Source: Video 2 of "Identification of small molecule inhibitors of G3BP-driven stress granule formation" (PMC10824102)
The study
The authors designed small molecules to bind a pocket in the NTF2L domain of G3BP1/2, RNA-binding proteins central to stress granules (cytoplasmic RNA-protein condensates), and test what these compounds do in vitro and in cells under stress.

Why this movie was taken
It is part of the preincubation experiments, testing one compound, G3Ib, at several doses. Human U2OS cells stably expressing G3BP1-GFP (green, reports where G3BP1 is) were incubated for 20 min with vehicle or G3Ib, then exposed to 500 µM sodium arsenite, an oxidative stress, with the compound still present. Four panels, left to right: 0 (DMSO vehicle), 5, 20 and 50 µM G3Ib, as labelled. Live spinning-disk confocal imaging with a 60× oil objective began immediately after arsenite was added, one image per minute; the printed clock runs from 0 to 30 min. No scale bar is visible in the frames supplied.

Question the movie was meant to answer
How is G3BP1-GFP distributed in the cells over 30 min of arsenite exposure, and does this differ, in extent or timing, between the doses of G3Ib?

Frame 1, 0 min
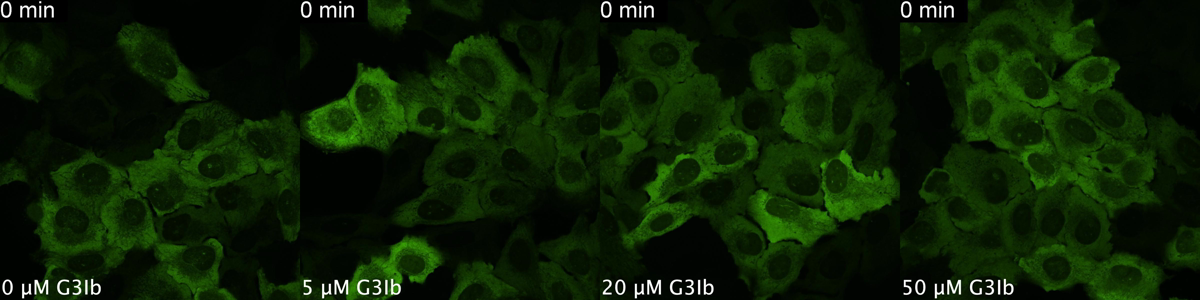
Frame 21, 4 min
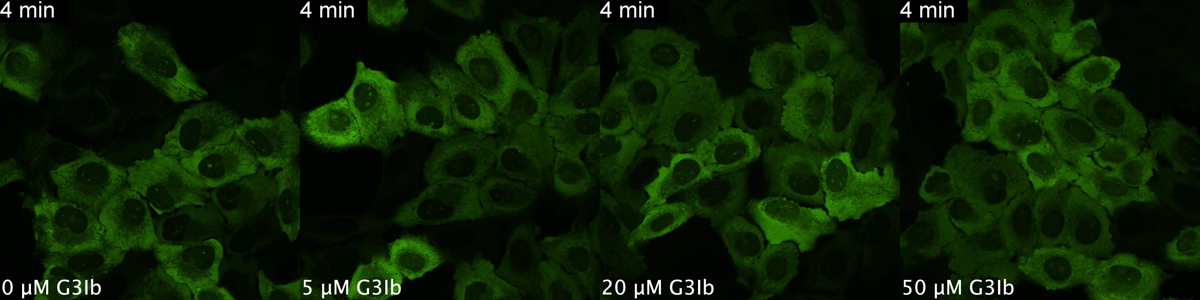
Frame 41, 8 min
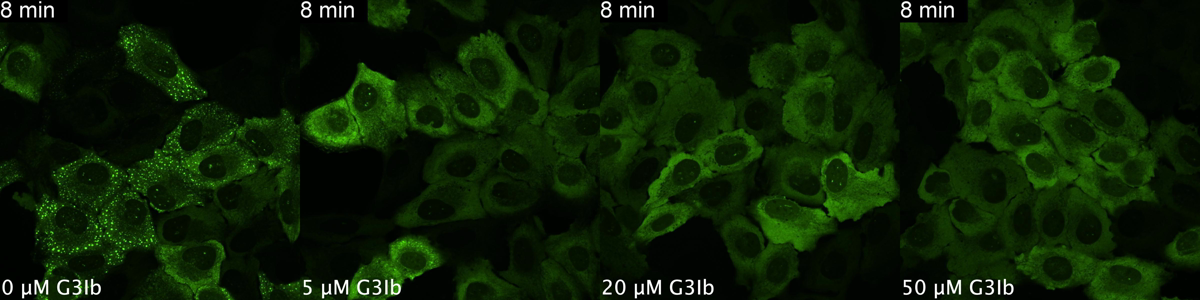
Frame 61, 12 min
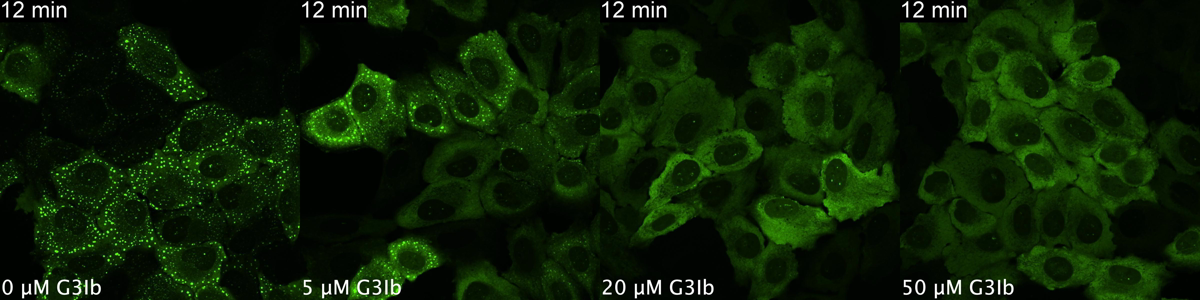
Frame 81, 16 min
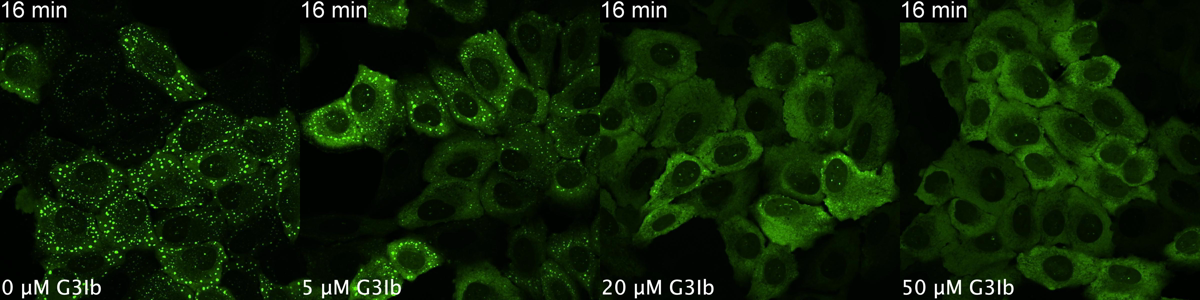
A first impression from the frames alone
Pre-existing nuclear G3BP1-GFP foci recruit signal in place before the cytoplasm condenses, apparently insensitive to G3Ib. Seen: three faint foci in this nucleus at 0 min become compact and bright between about 4 and 10 min. They keep nearly the same arrangement to 30 min, while the cytoplasm has no clear granules until about 13-14 min. Similar sharpening occurs in some nuclei at other doses. Inference: G3BP1-GFP joins fixed nuclear scaffolds, rather than forming new droplets, through a contact that does not need the pocket G3Ib occupies. The timing roughly matches the vehicle cytoplasmic switch, so the foci might act as an internal clock for arsenite arrival. Established: arsenite binds PML and remodels PML bodies, making these a candidate, but nothing here identifies the foci. Focus drift or bleaching of the surrounding pool could exaggerate the sharpening.

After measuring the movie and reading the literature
Stress-granule protein gathers in nuclear dots
When human cells are exposed to arsenite, the stress-granule protein G3BP1 brightens in small dots in the nucleus, some of them already there, even when a drug that blocks cytoplasmic stress granules is present.

G3BP1 is a largely cytoplasmic RNA-binding protein that builds stress granules. The movie asks whether a compound occupying its NTF2L pocket stops that in arsenite; the first reader instead noticed dots inside nuclei.

What cannot be tested comes first. No marker identifies the dots, no movie omits stress, and each is a single plane. The only non-arsenite movie, heat, is inconclusive: the two compound panels end at or below their start, but the dark-spot control falls too, and the enantiomer panels rise amid granules.

The observation holds. In the named 20 µM cell, two of three foci could be tracked. Their integrated signal rises about 2.5-fold by 30 min in nearly fixed positions, while the surrounding nucleoplasm stays flat; granules appear around that nucleus only after about 15 min. Across four panels with 20 or 50 µM active compound, nuclei with a detected spot go from 32 of 70 to 44 of 53, and contrast from 0.39 to 0.75. V1 alone is only suggestive. New spots therefore appear as well as old ones brightening: of foci chosen at the start, only 19 of 52 rose 1.5-fold by a tracking method that handles deforming nuclei badly. The rise is mostly gradual, not a synchronised clock.

The most useful contrast is V7. After 50 µM G3Ia or G3Ib mostly dissolves the cytoplasmic granules, nuclear contrast is 0.82 in 30 nuclei, against 0.45 in 30 nuclei early in arsenite, in the same direction in both panels. Dots also occur with mRuby3-tagged G3BP1, where their time course is irregular, and with antibody, which argues against a GFP artefact.

The interpretation is partly supported. Nuclear G3BP1 dots can form and persist while the compounds suppress cytoplasmic granules; a contact outside the pocket is an inference from that. 'Insensitive' is not shown: vehicle nuclei brighten sooner, although overlying granules may contribute. Foci come 'before' granules under drug partly because the drug delays granules; in vehicle both rise at about 6-8 min.

PML bodies are a plausible scaffold, because arsenic enlarges them through client recruitment and misfolded proteins enter them in stress, but this is a guess. The paper's text, as searched, does not discuss the dots, and Figure 3 plots granule area. Figure S2 nevertheless shows nuclear dots, including eIF3eta and PABPC1, which could be shared sites or antibody cross-reaction. Seven title/abstract searches found no earlier report.

Decisive tests: z-stacks with PML, SUMO, coilin and paraspeckle markers, an arsenite-free time course, PML knockout and a pocket mutant.

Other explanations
1. Focus shift, nuclear deformation or cell rounding brings dots into the plane (15%). For: one plane; new dots appear in nuclei. Against: dark-spot control nearly constant in V1/V2 treated panels; Perfect Focus used. It moves in V7 50 µM G3Ib (0.17 to 0.24), so a focus share there is possible.
2. Bleaching of the surround exaggerates contrast (3%). Against: absolute flux rises 2.5-fold with about 3% change of nuclear median in the named cell; population nuclear medians fall about 5-13% in V2 treated panels, too little.
3. Cytoplasmic granules above, below or inside nuclear folds (12%). For: clearly affects vehicle, enantiomer and late panels; random nuclear points rise there. Against: the named foci precede granules and sit where dots were seen at 0 min.
4. Tag, overexpression or antibody artefact (8%). Against: two tags and an antibody show dots. Green bleed into V6 red is unlikely: TDP-43-GFP at the brightest red pixel was 0.27-1.27 of nuclear median in 12 nuclei, though green saturates in some.
5. Compound, light or time, not arsenite, drives the dots (7%). For: no arsenite-free control. Against: dots brighten in vehicle nuclei at 6-8 min, though granule overlap limits this.

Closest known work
Nearest opened: PMC6669919 (keyword passages). Same: under proteotoxic stress, misfolded proteins and quality-control factors enter existing PML bodies. Differs: other stressors, and G3BP1 foci are not in the passages returned.
PMC8138125 (keyword passages): review; arsenic trioxide first enlarges PML bodies via SUMO-binding clients, and nuclear SUMO/RNF4 affects stress granules. Differs: no G3BP1 nuclear foci in passages read.
PMC3445614 and PMC3889398 (abstracts only): arsenic changes PML bodies, not G3BP1.
PMC10824102 (source, opened): static, unremarked nuclear dots.
Seven title/abstract searches returned no report of arsenite-driven G3BP1 nuclear foci. What is left as new: the time course, and persistence of the dots while G3I compounds suppress or dissolve cytoplasmic granules.

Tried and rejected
- Translation-only tracking of foci chosen at 0 min: 19/52 treated foci rose over 1.5-fold. Reported as counter-evidence; unreliable because nuclei deform and random nuclear points, with tiny starting values, also pass that threshold (about half or more).
- Fixed-mask vehicle nuclei (contrast up to 4.35): contaminated by granules.
- Heat as a negative control: I first read the pooled fall (0.67, n=20, to 0.48, n=28, p=0.019) as absence of the effect. That was too strong. Only one of two panels falls significantly (G3Ib 0.51 to 0.26, p=0.001; G3Ia 0.97 to 0.87, p=0.18), the dark-spot control falls too (0.42 to 0.26, 0.31 to 0.19), suggesting changed focus or contrast, compound came only at 25 min, and the endpoint includes recovery. Enantiomer heat panels rise (0.39 to 1.23, p=0.007; 0.44 to 0.62, p=0.37) but have granules.
- V7 enantiomer panels also rise (0.39 to 2.16, 0.80 to 2.06) but only 3 and 5 nuclei segment at the end, with granules.
- First script gave no output; V4 re-segmentation was cut off in the printout.

